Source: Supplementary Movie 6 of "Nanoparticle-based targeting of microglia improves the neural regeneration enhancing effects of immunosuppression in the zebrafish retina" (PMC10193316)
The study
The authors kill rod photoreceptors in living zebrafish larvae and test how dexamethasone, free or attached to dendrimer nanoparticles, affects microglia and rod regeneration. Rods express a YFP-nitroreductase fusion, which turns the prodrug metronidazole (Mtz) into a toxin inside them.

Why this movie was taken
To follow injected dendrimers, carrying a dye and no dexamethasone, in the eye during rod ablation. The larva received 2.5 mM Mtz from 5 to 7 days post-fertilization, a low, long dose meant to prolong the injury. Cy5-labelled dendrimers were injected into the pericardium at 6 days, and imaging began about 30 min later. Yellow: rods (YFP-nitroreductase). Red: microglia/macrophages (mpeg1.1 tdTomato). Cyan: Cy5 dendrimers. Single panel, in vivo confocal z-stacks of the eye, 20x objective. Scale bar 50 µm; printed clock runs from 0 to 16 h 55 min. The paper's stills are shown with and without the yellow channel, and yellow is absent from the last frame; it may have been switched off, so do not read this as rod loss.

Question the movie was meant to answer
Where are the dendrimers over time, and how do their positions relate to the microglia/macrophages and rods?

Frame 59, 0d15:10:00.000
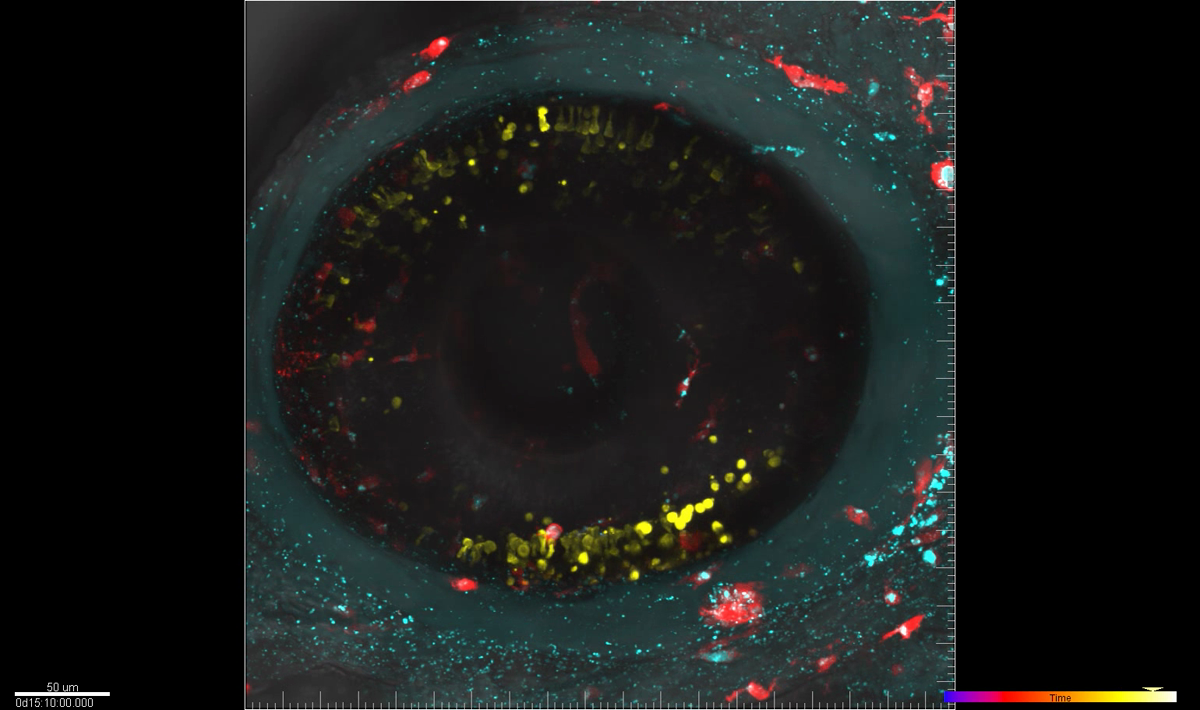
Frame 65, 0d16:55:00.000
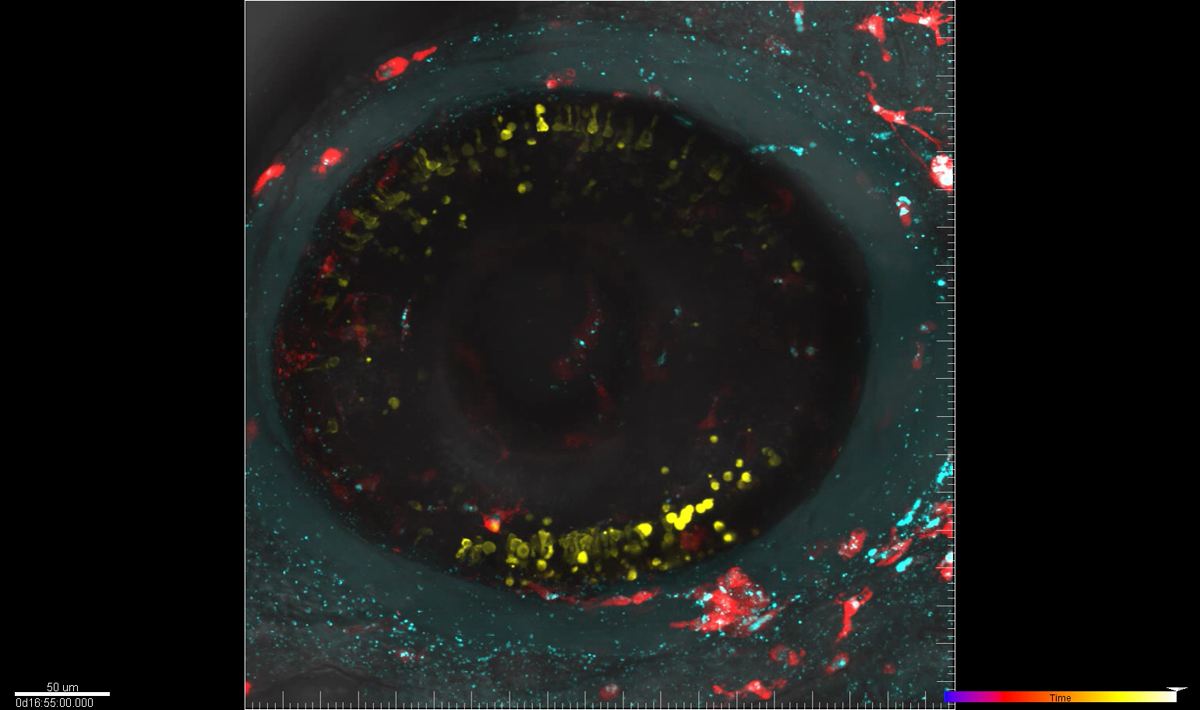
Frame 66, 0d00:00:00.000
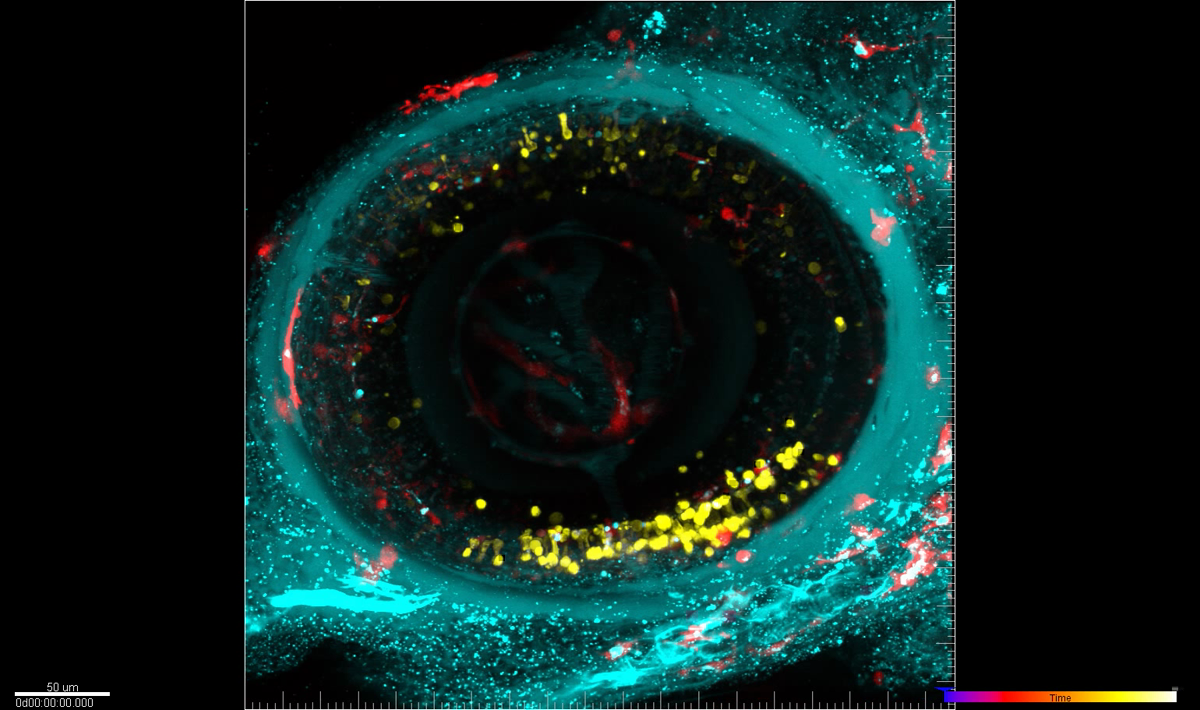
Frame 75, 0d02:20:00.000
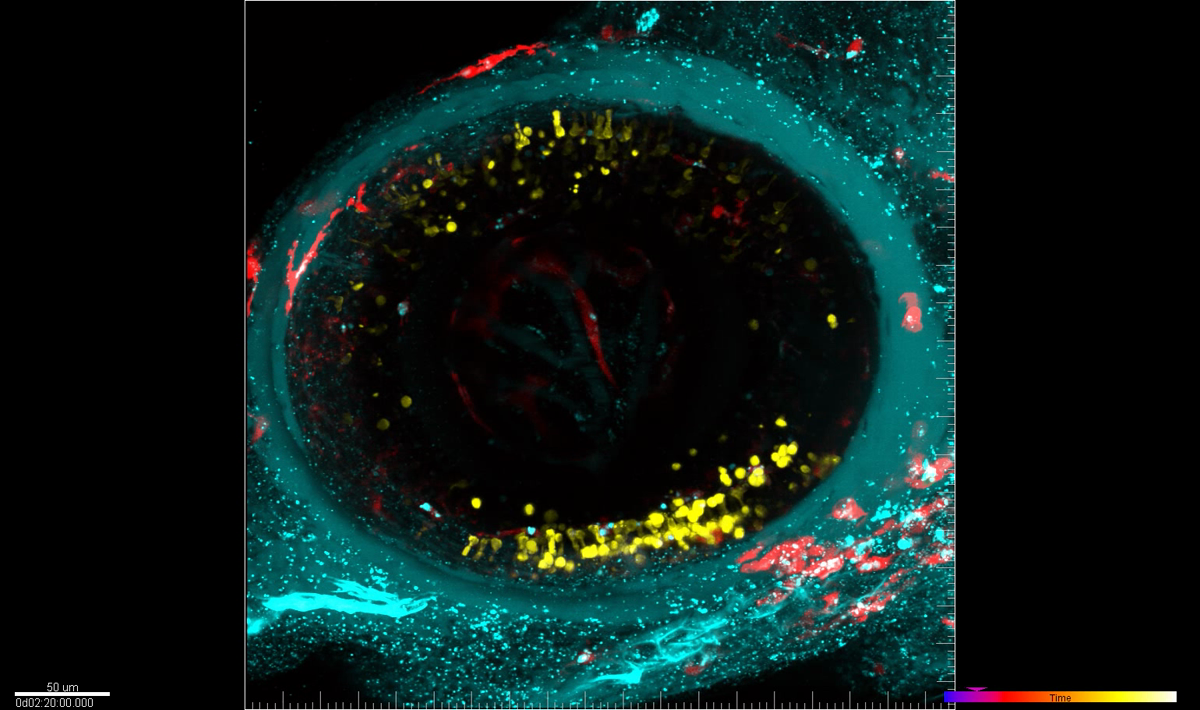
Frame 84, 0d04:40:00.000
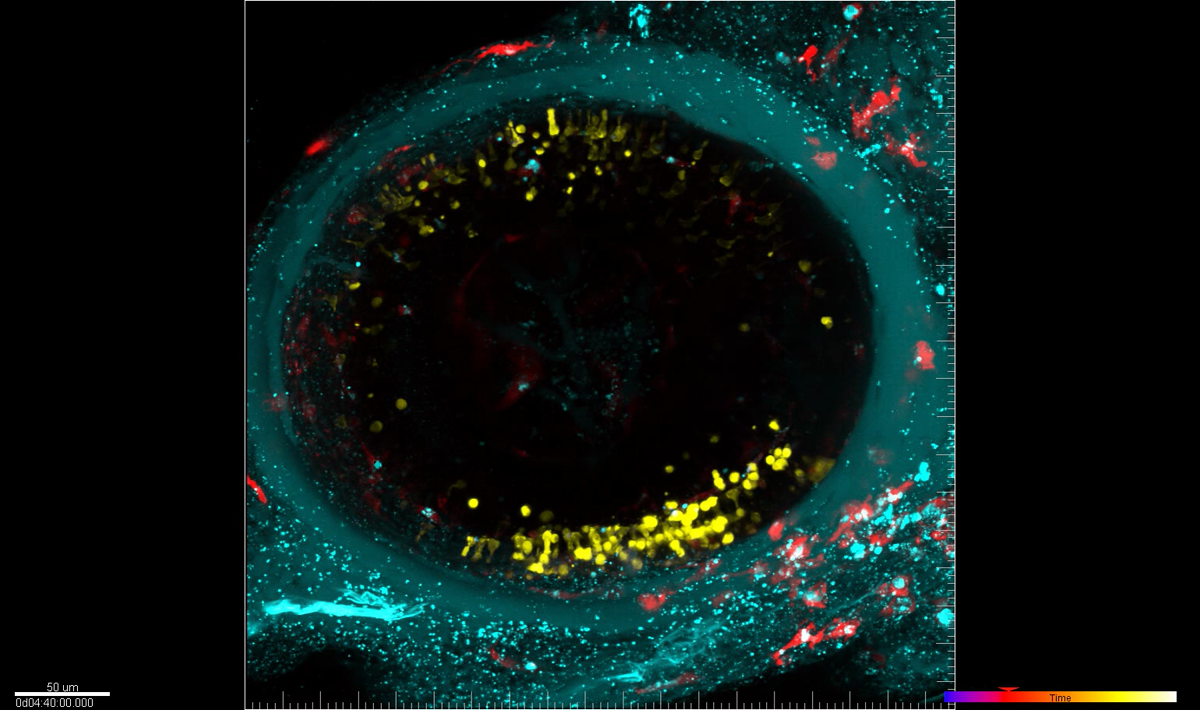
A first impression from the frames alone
Phagocyte holding dendrimer and rod material as separate cargoes, and apparently moving with both. Seen: at 16 h 20 min a tdTomato-positive cell contains a Cy5 store and a separate bright YFP body. At 16 h 55 min the YFP body has gone from its place and a similar one lies about 20 µm away within the tdTomato outline, while neighbouring rods stay put. Known: microglia engulf dying photoreceptors. Inference: one cell carries both drug carrier and rod debris in separate compartments. A dendrimer drug could then reach exactly the cells clearing rods, and the separation suggests the two cargoes do not quickly merge. The 35 min gap and the projection leave this as a strong candidate, not proof.

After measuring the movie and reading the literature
Immune cell carries drug carrier and rod debris
In one living fish eye, one immune cell holding drug-carrier particles appears to move away from dying rod cells with a rod-coloured lump, which was clearly apart from the particles in one of two images.

Microglia clear dying rods, and hydroxyl dendrimers collect in activated microglia. The question is whether one cell does both here, and keeps the cargoes apart.

Four deciding tests could not be run: orthogonal sections, minute-scale tracking, a lysosomal marker and an autofluorescence control. The evidence is one cell in one fish, in two images.

The movie repeats the same 30 time points three times, the last without yellow. Subtracting that pass isolates rod YFP. Frames 63 and 64 are one time point, 16:20; frame 65 is 16:55.

At 16:20 an elongated tdTomato cell at the lens-side edge of the rods has a Cy5 pool and, 11 µm along its axis, a YFP body, sharing no pixels. Red dips at both places and rises between and beyond them, as two vacuoles would look. At 16:55 that body is gone. A 4.3 µm YFP body lies 21 µm away, wholly inside the red outline, where YFP had been 0-6 in all 29 earlier time points and is now 114. Neighbours stay within about 1 px (median). Bright red sites elsewhere reach only 2.5 in YFP, against 146 and 141.

The first reader missed an earlier phase: from 14:35 to 15:45 a Cy5-loaded red cell, probably the same one, lay over these rods. Dendrimer first and rod material second is likely but inferred.

Several measurements go the other way. At 16:55 red does not dip at the body, the cargo centres are 2.9 µm apart with 6 of 53 pixels overlapping, and thresholded YFP falls from 11,248 to 6,798, though the first box includes neighbours. YFP under the cell fell after 14:00, but only to levels usual earlier, so no donor rod is shown. In a loose scan, five of eight new YFP bodies lay outside phagocytes; this was the largest. No second clear dual-cargo cell was found: 14 of 19 overlapping objects are early and mostly near crowded rods, and the other five are this cell or its probable earlier self. Planes were 5 µm apart.

Carriage of rod material by this dendrimer-loaded cell is therefore likely, not proven; separate compartments are undecided. Uptake mechanism and drug effect are untested.

The paper reports dendrimers in migratory microglia, but I found no such combination; Fig. 3c does not show it and Fig. 3e ignores YFP. The other five movies contain no dendrimer. Rod engulfment by mouse microglia and dendrimer endocytosis in culture are known, so one cell holding both is expected. What is left as new is a single in vivo example.

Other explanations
1) Chance overlap in projection, or a body entering the imaged depth (0.1). For: z collapsed; 5 of 8 loose new bodies arise without tdTomato. Against: site empty for 29 time points, body 100% inside tdTomato, which covers about 1.8% of the retina. This was a chosen event, so no p-value is given.
2) Adherent, pushed debris rather than engulfed (0.1). For: at 16:20 the body is toward the trailing end. Against: tdTomato on both sides and central in the soma 35 min later.
3) Two different bodies or two different cells (0.2, compatible with phagocytosis). For: YFP sum falls 11,248 to 6,798; a nearby free body at (529,516) also dims, 78 to 30, at 16:55 and could be the one taken.
4) Not rod YFP: autofluorescence, or the macrophage's own EYFP, since the w201 reporter cassette contains EYFP (0.05). Against: compact body, rod-like brightness, sampled tdTomato sites elsewhere dark; switching would remove tdTomato (established knowledge). No spectral control.
5) Bleed-through or codec residue: rejected for this body; accepted for the 15:45 event at (694,352).
6) Cargoes share a compartment or fuse at 16:55: not excluded; 2.9 um apart, 6/53 px overlap.

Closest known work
Nearest opened: PMC10193316 (source): dendrimers in migratory microglia near dying rods; rod cargo in those cells not described.
PMC4568951 (opened, passages): mouse rd10 microglia contact, engulf and translocate whole rods within 10-15 min, breakdown in about 1 h; no nanoparticle, explant.
PMC6102539 (opened, passages): hydroxyl PAMAM D-Cy5 enters microglia mainly by fluid-phase endocytosis, more when activated; in vitro, no debris co-cargo.
PMC4553390 (abstract only): zebrafish microglia engulf dying spinal neurons live; no dendrimer mentioned.
PMC9674339 (abstract only): zebrafish microglia engulf one apoptotic neuron at a time; no dendrimer mentioned.
White et al. 2017 (PNAS), cited by the authors for phagocytosis: not found by search, not opened.
Left as new: one in vivo example of both cargoes in one cell.

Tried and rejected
TdTomato bleed-through into yellow (rejected). Drift (corrected; at most 0.7 px per axis in the last two steps). Duplicate frames: 63 and 64 are one time point, so there are two independent images. Other dual-cargo cells: 19 of 126 red+Cy5 objects overlap YFP; 14 of 19 are in the first 2.5 h, mostly over or near the crowded rods where projection overlap is expected; the other 5 are this cell or its probable earlier self, 14:35-16:55. So there is no second clear example. New body at 15:45 (694,352) rejected as codec residue. Loss of a donor rod: came out uninformative, because the rod-edge ROI returns to its usual earlier level and other rods fluctuate. Conservation of the body's YFP: not met, 11,248 to 6,798, with a contaminated first box. First random-site control gave NaN from edge boxes and was redone.

